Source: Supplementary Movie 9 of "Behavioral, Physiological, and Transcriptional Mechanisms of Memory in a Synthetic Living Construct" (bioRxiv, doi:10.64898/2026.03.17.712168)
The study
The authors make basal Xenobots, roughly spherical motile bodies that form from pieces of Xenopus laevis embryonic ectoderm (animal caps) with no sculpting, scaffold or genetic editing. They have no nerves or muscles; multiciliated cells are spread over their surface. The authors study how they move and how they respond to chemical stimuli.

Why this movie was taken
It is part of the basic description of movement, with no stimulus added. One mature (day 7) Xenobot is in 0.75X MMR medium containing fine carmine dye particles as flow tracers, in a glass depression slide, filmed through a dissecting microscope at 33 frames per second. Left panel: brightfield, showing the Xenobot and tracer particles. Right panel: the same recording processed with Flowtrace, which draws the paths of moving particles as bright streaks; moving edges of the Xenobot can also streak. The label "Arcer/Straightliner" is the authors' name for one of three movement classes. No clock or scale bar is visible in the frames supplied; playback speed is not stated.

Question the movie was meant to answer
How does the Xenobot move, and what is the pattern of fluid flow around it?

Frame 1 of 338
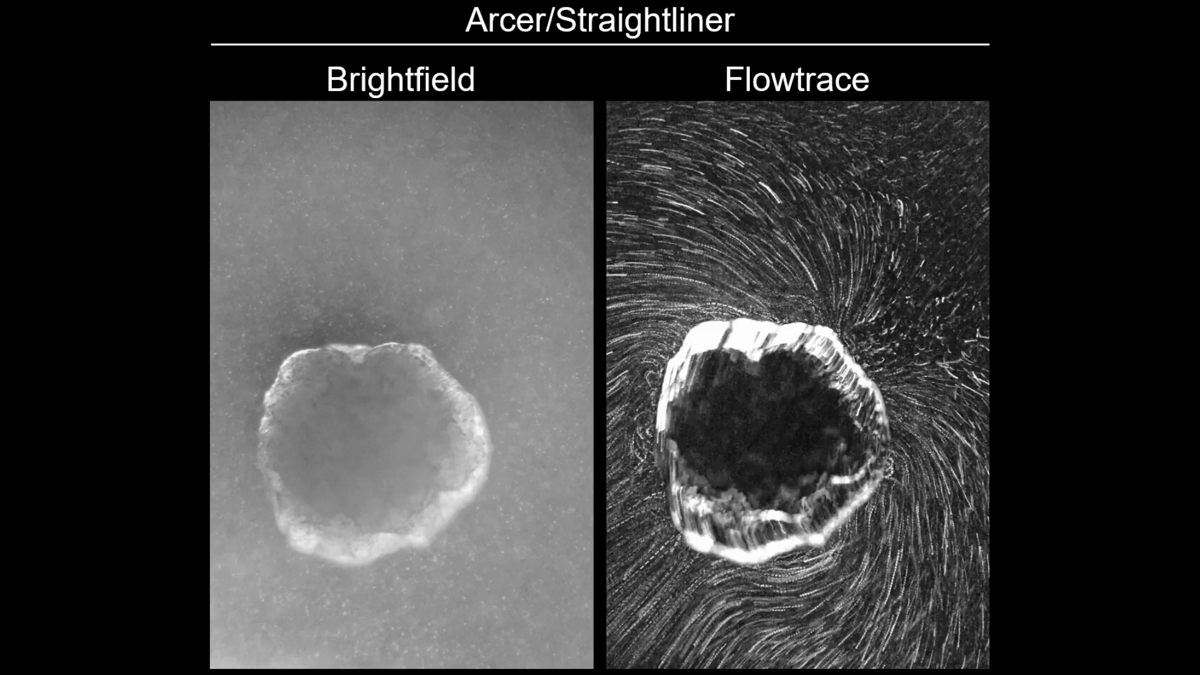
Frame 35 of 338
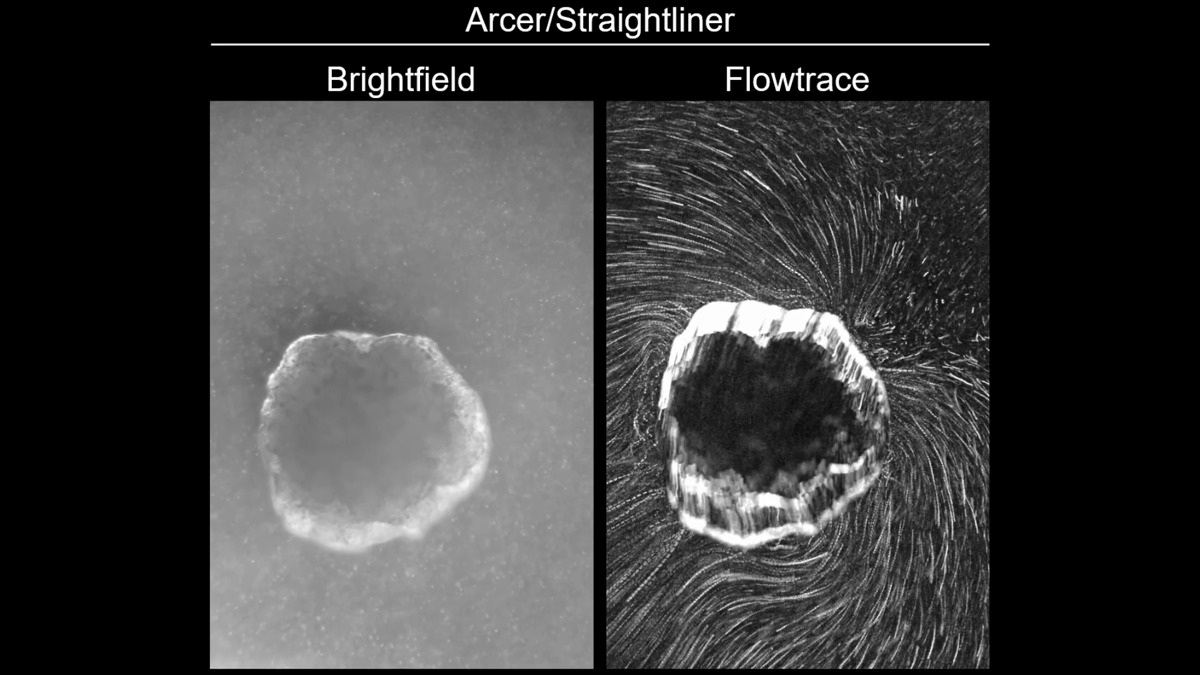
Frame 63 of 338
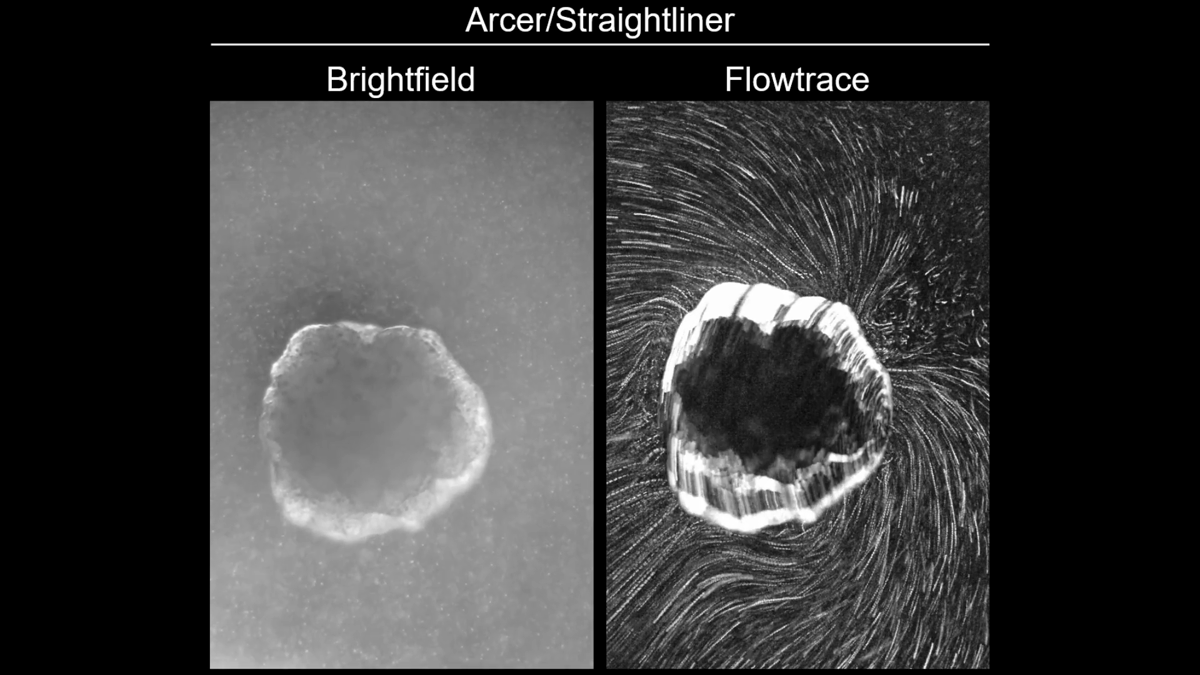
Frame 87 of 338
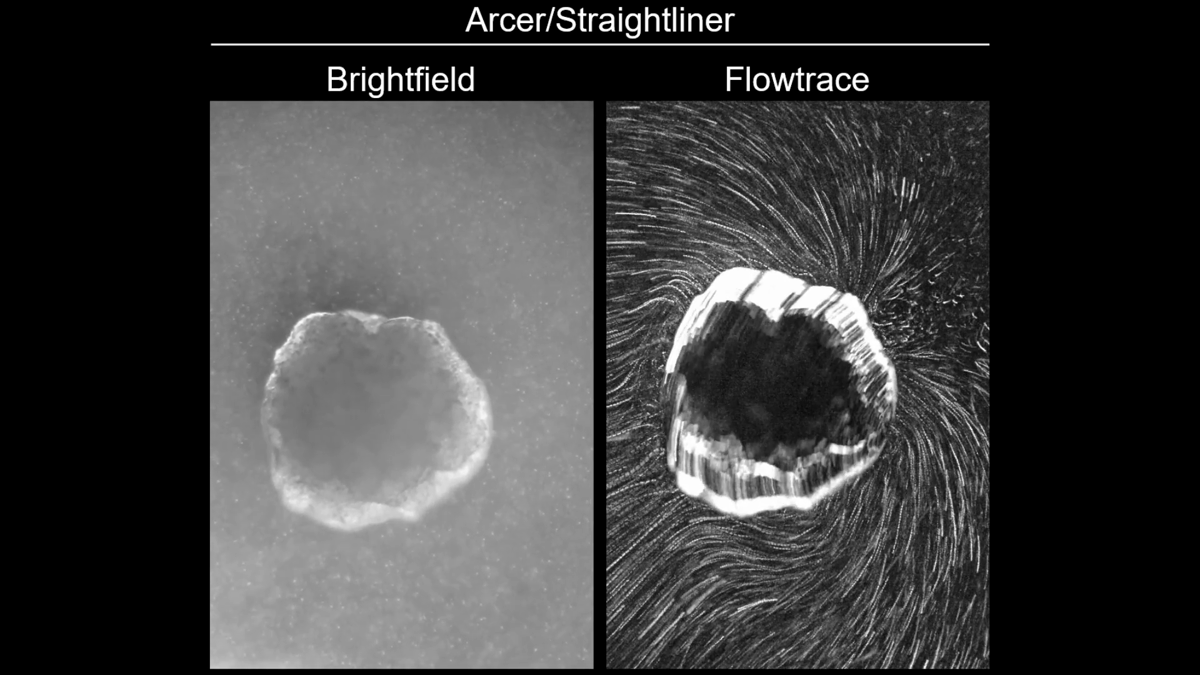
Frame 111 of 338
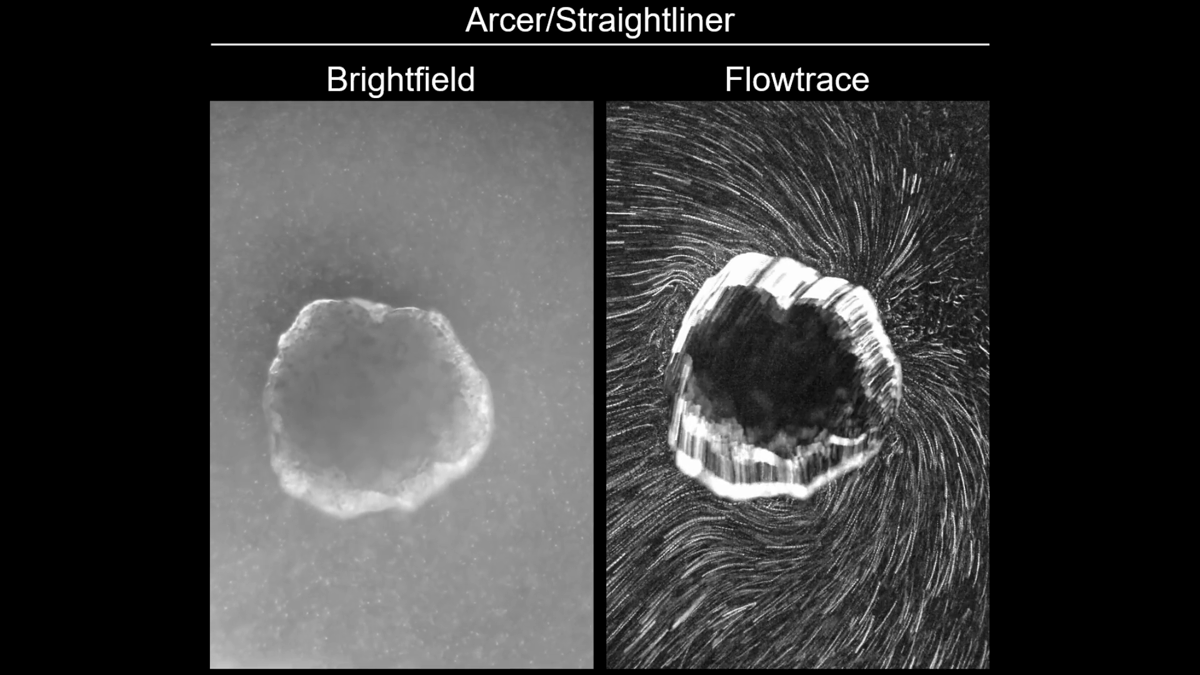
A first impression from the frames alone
The still patch may mark a pole where two ciliary beat domains diverge, with the jet at the opposite pole. In Flowtrace, paths fan away from one shoulder on both sides of a wedge of short disordered streaks. One family crosses the front toward the outer flank and the other follows the inner flank rearward. The wedge swings with the body (notes: about 25 degrees while the tissue turns 28), and the fastest outflow leaves the diametrically opposite corner. A continuous tangential beat field on a closed ball must vanish somewhere (established topology). Inference: the patch sits over such a zero, a tissue-fixed polarity boundary, and this self-organised body has a flow axis that nobody imposed.

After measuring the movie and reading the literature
Still-water sector turns with the Xenobot's body
Beside one shoulder of this living frog-cell ball the water stands still while the strongest jet leaves the opposite side, and both turn with the body; whether the quiet sector is a boundary between two beating directions or a stretch without effective cilia cannot be seen in this movie.

What cannot be answered comes first. The proposal needs cilia or basal bodies to be seen, and fluid motion above and below the imaged plane. Neither exists for this movie, so the cause of the still patch is untested.

The patch itself is real. In this one arcer, tracking the carmine particles directly shows a sector of almost motionless water whose angle follows the body's 37.7-degree turn with slope 1.01, while the jet stays 165-183 degrees away in 10 of 10 time blocks. Fixed dirt, missing tracers and a quiet place in the well do not explain it.

The authors already report it: arcers have one major thrust and no flow opposite, marked by arrows in Figure 2D. The new part is quantitative. Flow maps turned with the body rather than the laboratory in 3 of 3 Xenobots measured. But travel direction turned too, and only the rotator separates body-fixed from travel-fixed flow clearly. The spinner lost its main jet in 1 of 8 blocks. A still sector facing a jet was found in 1 of 3 bodies, so it is not a rule for Xenobots.

Do two beat domains diverge there? The in-plane current does reverse its sense across the sector, and tangential flow reverses just twice round the ring in 8 of 8 rotator blocks and 6 of 8 spinner blocks. That is the smallest non-zero number possible, hence weak evidence. Against a simple pole, a 20-degree dead band fits better than a sharp zero in 10 of 10 blocks, though marginally in three, and strong outward streams start at its edges. The rotator's still sector has no tangential reversal. After embryo extract, one body of unchanged outline shows its thrusts and quiet regions moved; this was judged by eye and rolling is not excluded.

Topology does not settle it, because it does not place a zero on this ring. Average flow is outward in 10 of 10 blocks, so fluid enters from above or below, and a pole could be there. Rings nearest the surface disagree with the outer ones and are unreliable. The body heads at -86 degrees in its own frame while the sector lies near -40, so it travels about 45 degrees off the supposed axis; contact with glass or unseen surfaces may explain this.

I favour a sector without effective in-plane beating (about 50%) over a polarity boundary (about 30%). Staining cilia and basal feet on the same oriented body, with a side view of flow, would decide. One arcer was measured; nothing here extends to the class.

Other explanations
(1) Polarity boundary, a zero of a continuous beat field: about 30%. For: in-plane sense reverses at the sector and again at the jet; the ring has just two tangential sign changes in 8 of 8 rotator blocks and 6 of 8 spinner blocks. Against: two is the minimum non-zero even number, so this is weak; topology does not require a zero on the imaged ring; the ring is a net source, so fluid must enter from above or below. In the rotator the reversals sit on moving water, and its still sector (body angle 127-143) has no tangential reversal. The side opposite the fastest flow is usually not quiet: 0.86-2.33 of ring median in spinner, below 0.7 in 2 of 8 rotator blocks. In one body given extract, thrusts and quiet regions moved although the outline looks the same (by eye, roll not excluded); an unchanging structural axis alone would not do that. (2) Cancellation of pumping, translation and vertical flow near the glass over a uniformly ciliated shoulder: about 15%. (3) Wall shelter, fixed dirt or failed tracking: about 5%; main versions rejected.

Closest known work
Nearest: the source preprint (opened), which has the same still region and jet. Left as new: the body-angle measurement, net outward flow and off-axis travel, each in one arcer. PMC10811512 (Anthrobots, passages opened): cilia-coverage pattern relates to linear or circular movement; human airway spheroids, no flow map in the passages read. PMC12015265 (basal Xenobots, passages opened): rotation changes to linear/arcing motion after vibration; no flow map in those passages. PMC7616087 (passages opened): mosaic ciliated skin of intact Xenopus embryos drives a homogeneous anterior-posterior flow. PMC10300678 and PMC6356347 (squirmer theory) not opened. Searches on explant polarity returned no direct match.

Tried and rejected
First velocimetry pass had too strict a duplicate filter (0-5 pairs per block); redone in a check. Edge-based masks followed the halo; texture registration used instead. Fixed dirt, missing tracers and a laboratory-fixed quiet zone rejected as main causes. Body-fixed versus travel-fixed tested: separated only in the rotator. 'Always a still point opposite the jet' failed in spinner and rotator. Extract movies 13 and 15 give no brightfield for registering the body, so only compared by eye. Absolute speed not derived; no scale bar.

